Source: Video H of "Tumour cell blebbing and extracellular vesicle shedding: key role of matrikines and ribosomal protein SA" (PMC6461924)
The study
The authors treat cultured human tumour cells with elastin degradation products (EDPs, soluble peptides of about 75 kDa average made from purified bovine elastin) and ask whether and how these matrix fragments affect cell shape, the cell surface and the release of material from cells.

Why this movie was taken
It is one of a set of four with or without EDPs and with or without EGCG, a green tea polyphenol used as a drug treatment against RPSA, a cell-surface protein already known to bind elastin and laminin. Here both EGCG and EDPs are present. The cells are HT-1080 fibrosarcoma cells expressing GFP-Hsp90 (green, showing where the tagged chaperone Hsp90 is). Single panel, captioned as live spinning disk microscopy. The methods give EDPs at 50 µg/mL and, for a related assay, EGCG at 10 µM; live stacks are described as about 22 s apart for 20 min, but it is unsure that this applies to these 81 frames. No clock, scale bar or label is visible.

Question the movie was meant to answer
How do cell shape, the cell edge and the GFP-Hsp90 signal behave over time when EGCG and EDPs are both present?

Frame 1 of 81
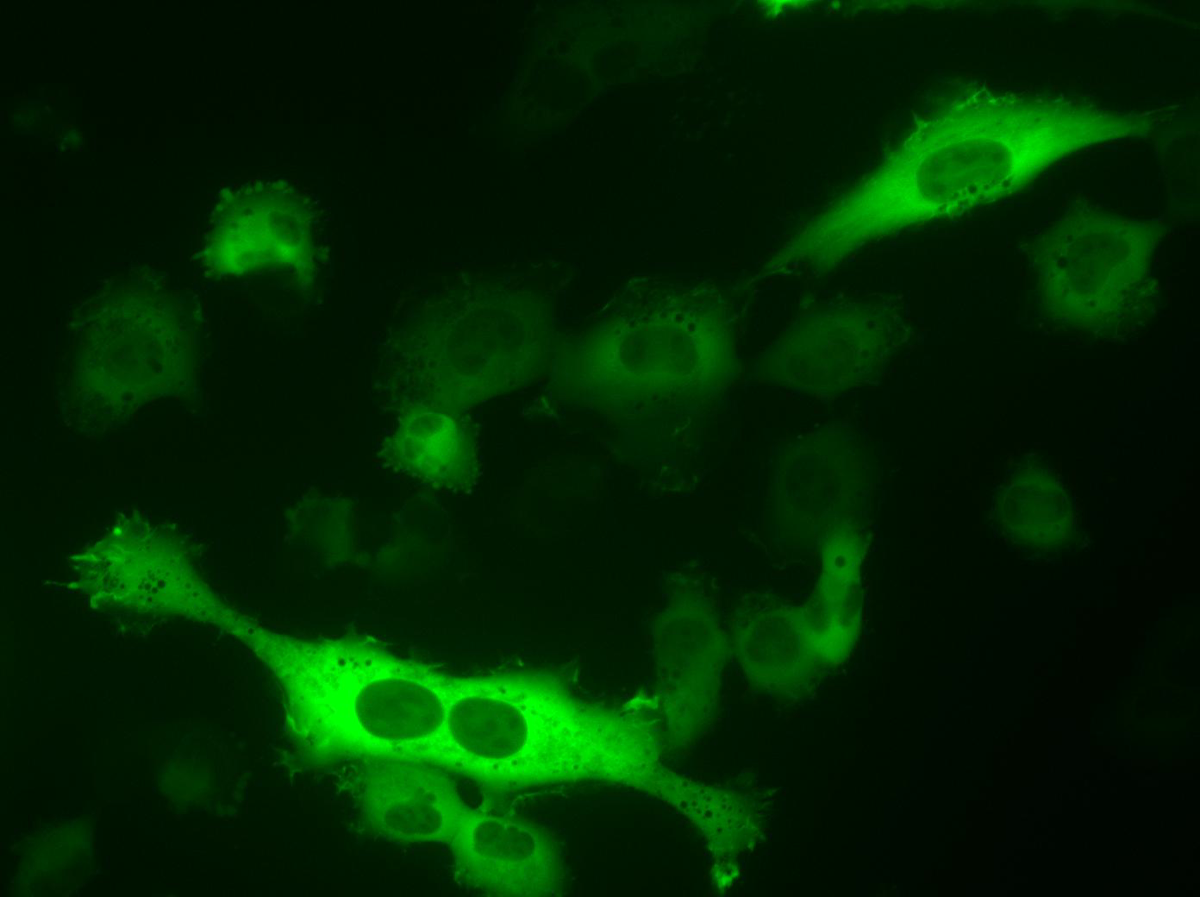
HT-1080 fibrosarcoma cells are motile tumour cells that normally crawl by pushing out actin-rich protrusions, gripping the matrix and contracting the cell body. Their GFP-Hsp90 reports where this abundant ATP-dependent chaperone resides; because it fills the cytosol, it also outlines cell shape and would reveal cytoplasm being pushed into blebs or shed. EDPs are soluble elastin fragments that may act on the surface through RPSA, which binds elastin and laminin. EGCG is there to interfere with RPSA, so the test is whether cell shape and edge stay calm despite EDPs.

At the start, most cells are spread and attached. The brightest is stretched between two broad, spiky ends joined to its body by narrower necks, and it appears to hold two nuclei in one cytoplasm, probably from failed division or fusion. Hsp90 is mainly cytosolic: nuclei are dimmer, and small round dark spots are probably vacuoles or lipid droplets that exclude it. Differences in brightness between cells probably reflect expression level, cell thickness and focus. Fine spikes, probably filopodia or retraction fibres, fringe many edges, while a few small, compact cells carry knobby margins that could be blebs or short protrusions. One frame cannot show whether these are active, or separate drug effects from normal variation.

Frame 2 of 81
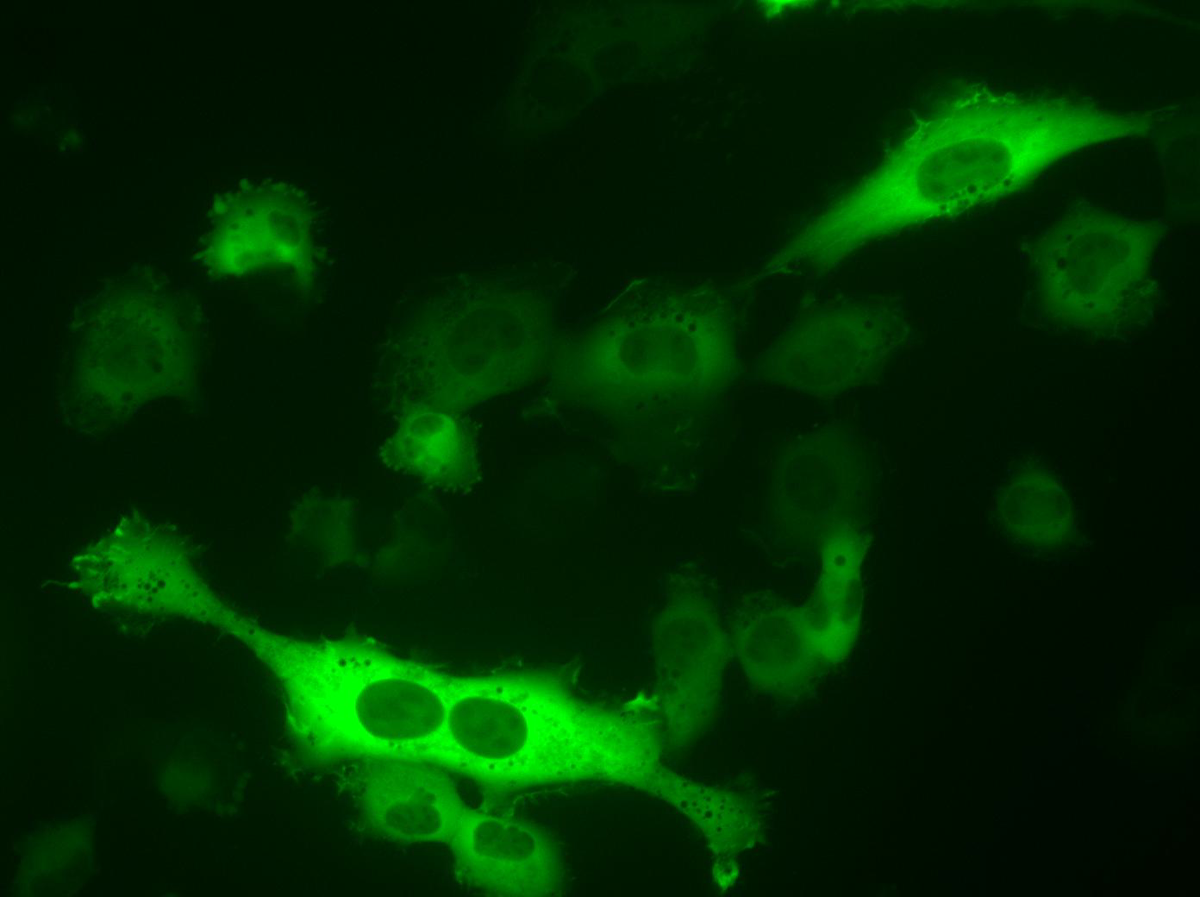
The cells are remodelling their edges while their bodies stay anchored, as expected if cortical actin turns over much faster than adhesions let a cell move. In the binucleate cell, the nuclei, necks and overall length hold still, but the fan-shaped end farther from its body rearranges. A compact bright spot near its margin becomes a short ridge in almost the same place, and neighbouring folds lengthen and shift. These are probably ruffles, where folded membrane stacks more cytoplasm and so more GFP-Hsp90, rather than sites that recruit the chaperone. A thin fibre ahead of this fan bends without clearly lengthening, so it is flexible and probably not fully stuck down.

At the opposite end, the small terminal knob becomes rounder on its narrow stalk but remains attached, so nothing has been shed there. In the compact cell farthest to the upper left, the rounded marginal knobs change within this single step: the largest gives way to two, one of them bigger. They could be small blebs or short protrusions, and one step cannot separate these. So EGCG plus EDPs leaves edge dynamics running; whether it dampens them requires the companion movies.

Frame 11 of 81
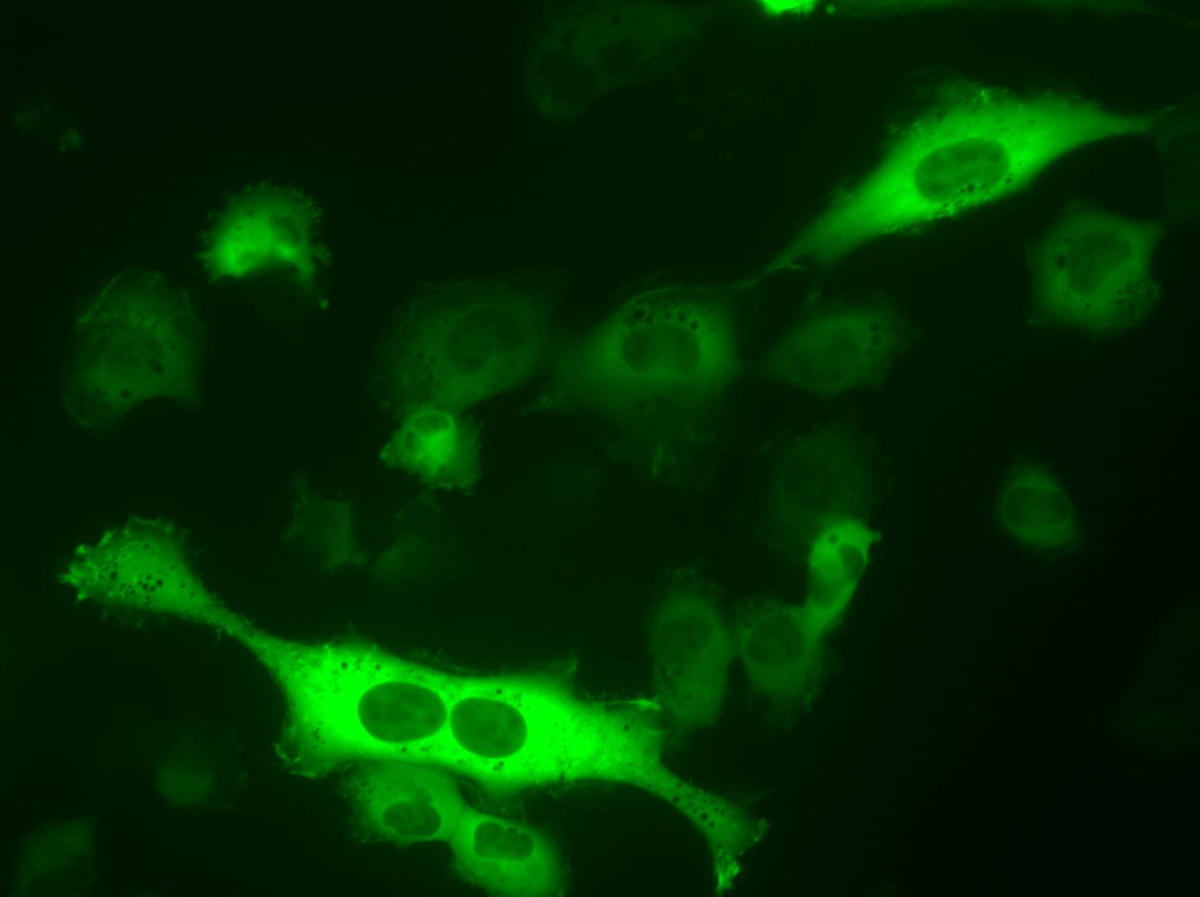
One small, bright cell is now moving its body, while most others still only rework their edges. In this curved cell, Hsp90-rich cytoplasm first fills a lobe against its dimmer neighbour. Mostly between frames 5 and 8, that lobe drains and narrows into a tail still touching the neighbour, as the opposite end swells and rounds up and the dark nuclear region follows toward it. Actomyosin contraction at the rear probably squeezes cytoplasm and nucleus forward. The brighter front more likely reflects thicker cytoplasm than new Hsp90. At frame 11 the swollen end carries a small round knob, which would fit a bleb pushed out by raised pressure, though a short protrusion is possible.

The binucleate cell stays anchored: spikes on its far fan shorten, and the stalked knob collapses into a tapered end without visibly detaching. Its upright ruffle beside a neighbour flattens into a thin spike. In the upper-left compact cell, large round knobs come and go within a few frames, then give way to a finer fringe. A round spot brightens just beyond its trailing tip; whether it is joined to the cell is unclear. EGCG plus EDPs therefore still permits contraction, movement and brief bleb-like knobs.

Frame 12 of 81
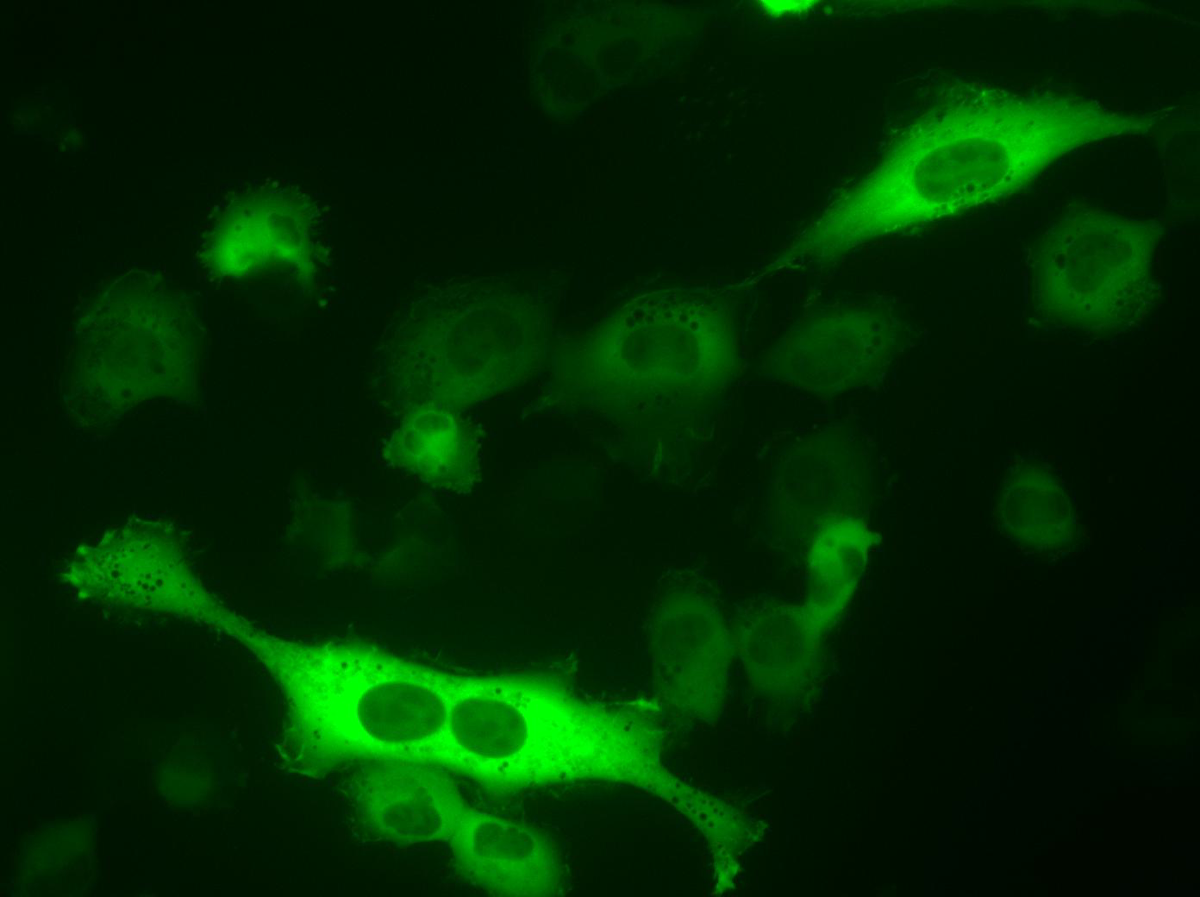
The cells keep renewing their edges while their bodies stay put, so over this single step the active layer is the thin cortex, not the adhesions that hold each cell. In the binucleate cell, the small folds at the corner beside its body rearrange, while both nuclei, the necks and the spike toward its dim neighbour barely shift. Continued actin assembly and disassembly probably drives this. That neighbour's nearby lower margin becomes more tapered, perhaps a small local retraction.

The compact cell above the binucleate one slightly withdraws its pointed side and fills out its opposite lower corner, with Hsp90-rich cytoplasm still concentrated near its centre. Its fringe stays short and knobby, and no rounded bleb swells or detaches.

The curved cell holds its new shape and its tail stays connected, so its displacement is not continuing at a visible rate here. The round knob at its swollen end persists and looks slightly larger, still attached. The round spot beyond the upper-left compact cell also stays in place, so it is not drifting away as a free fragment would. One step cannot tell a pause from slow movement.

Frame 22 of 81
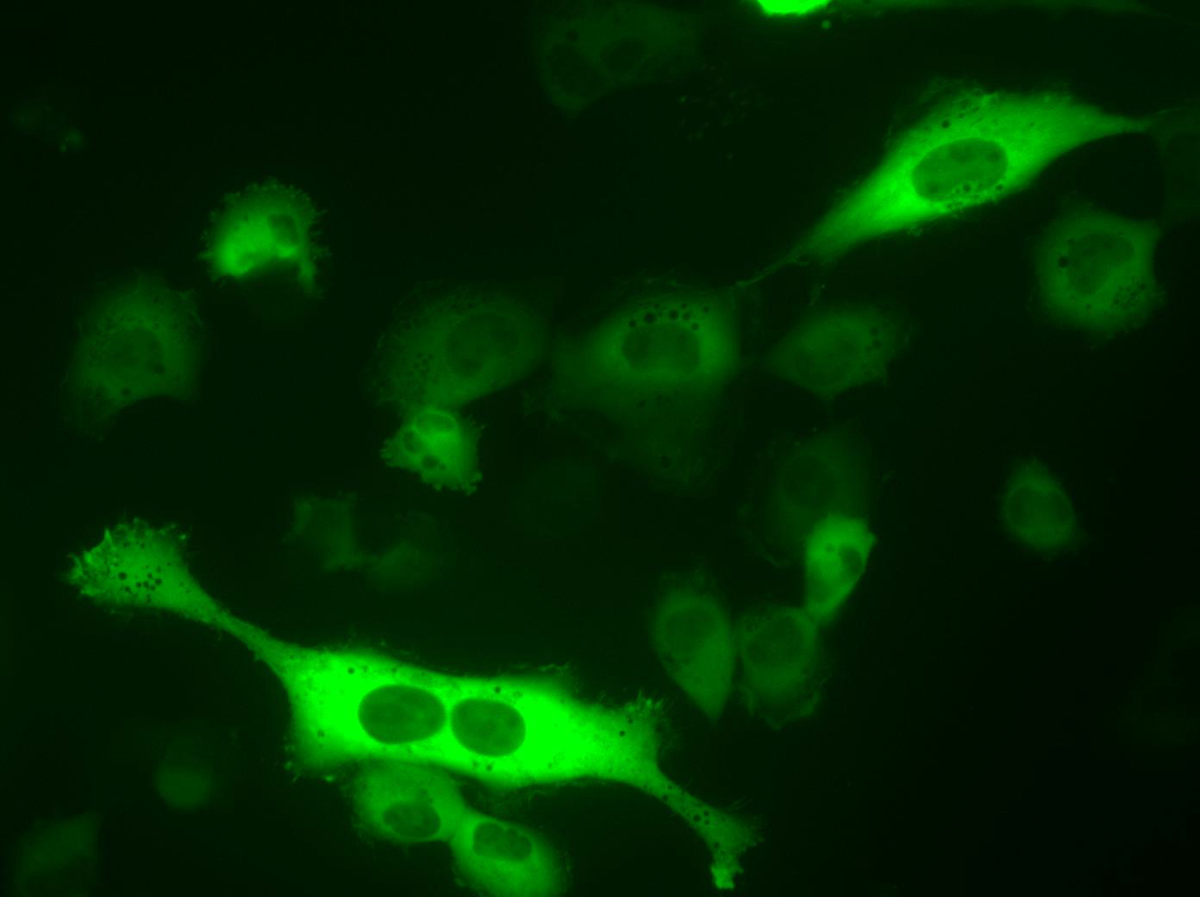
The cells are exchanging one kind of edge protrusion for another while most bodies stay anchored, so actin assembly remains active with EGCG and EDPs present. In the binucleate cell, the single spike toward its dim neighbour first branches, then gives way to a tuft of short upright fingers over a faint, thin fringe. Folds at the lower body corner fade, so protrusion is being redistributed locally. The dim neighbour narrows to a point as its margin draws inward, supporting the earlier suggestion of retraction.

The curved cell broadens its body and keeps only a narrow link to its neighbour, probably as contraction drains the tail. Its round knob is taken back by about frame 15, and a second one swells at the same end at frame 20 and is already shrinking by 22. Repeated swelling and withdrawal fits blebbing; other cells draw blebs back over 1-2 minutes (PMC4632591), but the uncertain frame interval prevents a direct comparison. The spot beyond the upper-left compact cell fades in place, so shedding is not established.

In the compact cell above the binucleate one, additional round Hsp90-excluding compartments become distinct as its bright centre breaks up. These may be enlarging vacuoles or macropinosomes, though thinning or a focus shift could also reveal them.

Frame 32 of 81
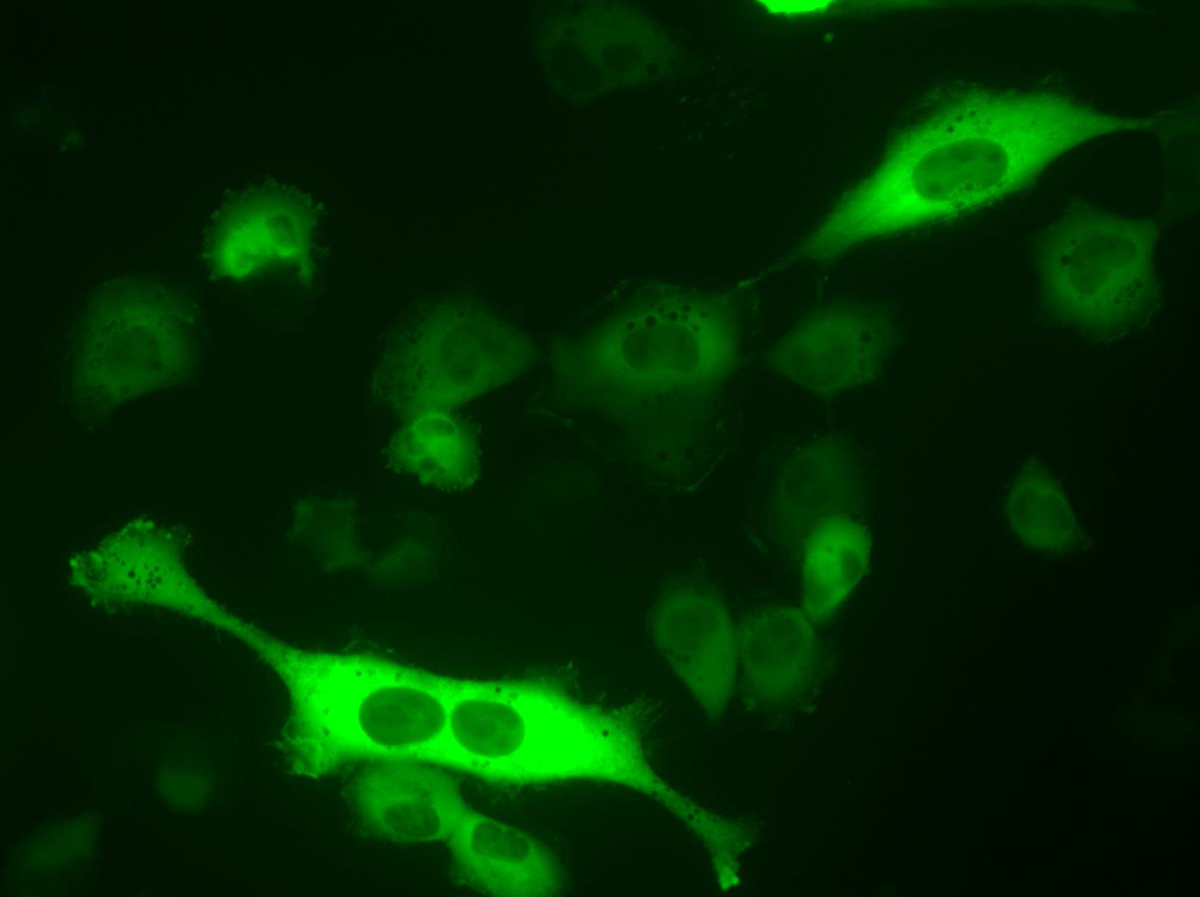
The binucleate cell is again moving its protrusive activity around a fixed body, which supports local redistribution rather than a general quieting of the edge. Its short fingers on the side toward the dim neighbour splay into finer, separate spikes early in the interval. At the opposite lower corner, where folds had faded, a fringe returns and thickens into bright, Hsp90-filled ruffles. Rho-family GTPases probably switch actin assembly on and off at these sites. The far fan's margin becomes smoother.

The larger dim cell touching the top of the compact cell is contracting: its outline loses about a tenth of its area and its broad side narrows to a point aimed at the faint spread cell. Contraction against a remaining attachment at that point would produce this shape. The compact cell itself draws in its lower corner and rounds up, probably by cortical contraction with local loss of adhesion. Its Hsp90-excluding compartments persist throughout, making a momentary focus effect less likely, though vacuoles and macropinosomes remain indistinguishable.

The faint spread cell in the middle gains a thin, sharper outline along its lower margin, either a forming ruffle or a lamella coming into focus. No lasting bleb or shedding is visible.

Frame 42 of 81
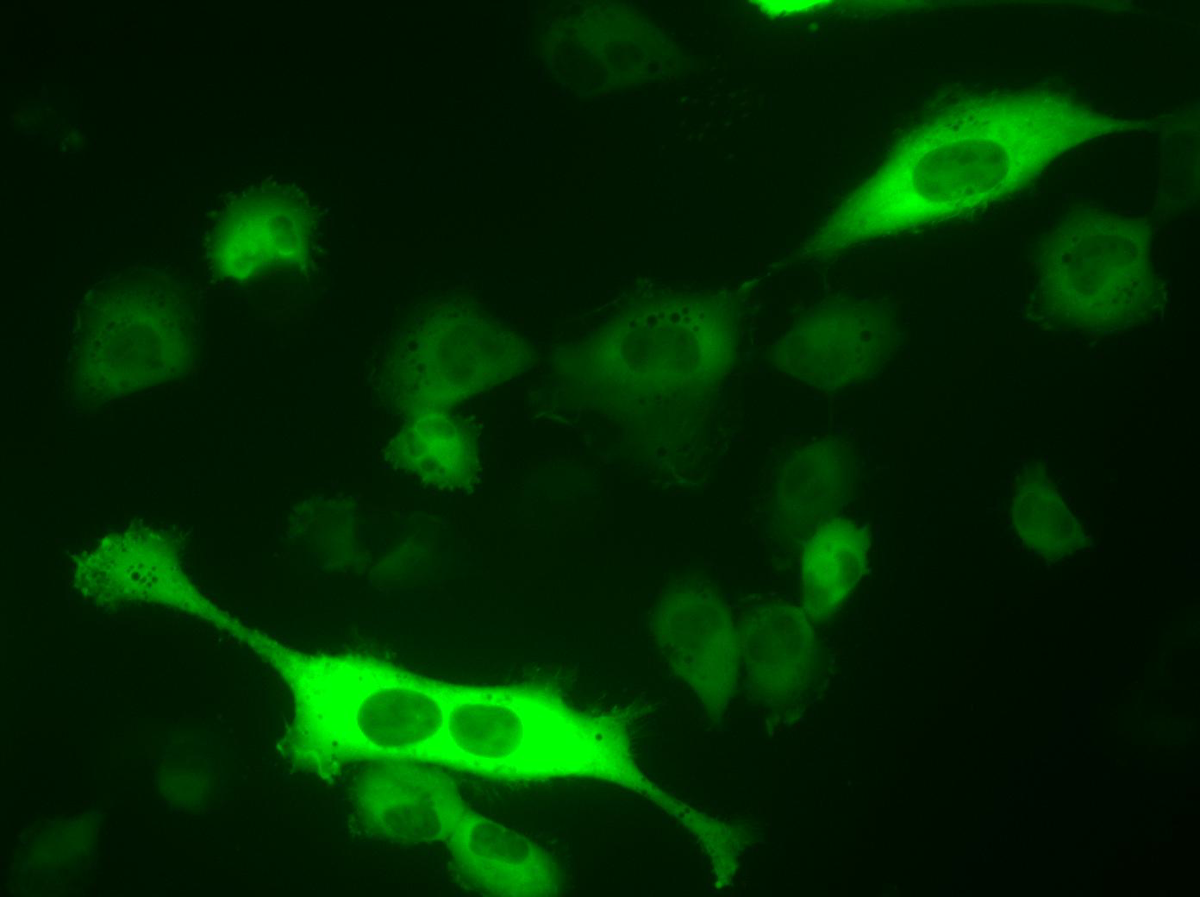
The cells are starting to pull their bodies in while their edges keep switching form. In the binucleate cell, the end of the body nearer the terminal knob draws back toward the nuclei and the neck beyond it narrows, and late in the interval both nuclei begin to shift toward the far fan. Actomyosin contraction between two anchored ends would do this. The ruffles at its lower corner break into spikes from about frame 36, with a folded ridge remaining, and spikes toward the dim neighbour gather into a thicker projection, probably as filopodia lean together and bundle.

The dim cell above the curved cell loses most of its thin skirt and becomes a compact oval, so loss of spread area is not confined to one cell.

The compact cell above the binucleate one carries round knobs at its lower side at about frame 37, but its margin is spikier by frame 42. Short protrusions and small blebs both remain possible. The faint spread cell's lower outline gathers into a straight ridge and then breaks up, which favours a transient ruffle over a simple focus change. Hsp90 remains diffuse and cytosolic.

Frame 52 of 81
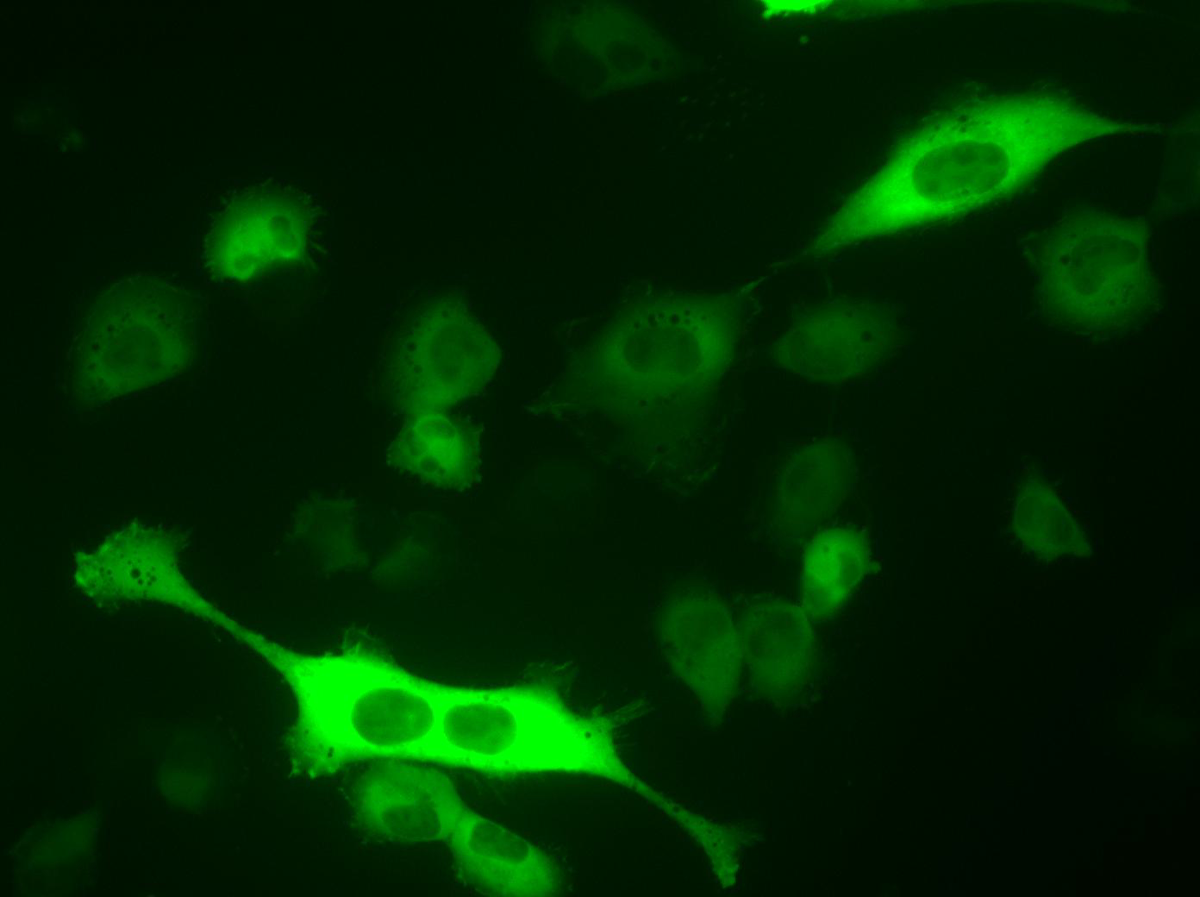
The cells are now showing sudden release of tension alongside edge renewal. The dim cell touching the top of the compact cell and the faint spread cell beside it point at each other across a narrow gap, with a faint haze between their tips. Between frames 48 and 49 the dim cell snaps its point in and becomes rounded, and the facing end of the spread cell also pulls back. Recoil on both sides suggests that a cell-cell contact or thin bridge parted under actomyosin tension, though loss of grip on the substrate could contribute. No fragment is visibly left behind.

The binucleate cell shifts its ruffling to its upper margin: fringes at both shoulders rise into folded, Hsp90-containing sheets. The thick projection toward the dim neighbour separates into straight spikes again, so its apparent bundling was reversible. Both nuclei and the adjoining body keep drifting toward the far fan while the two ends stay anchored, and the opposite neck thins markedly, which fits continuing contraction between them.

The curved cell gains another small round knob at about frames 51-52, on the same flank as its earlier ones. Its recurrence strengthens the bleb reading, although it remains attached.

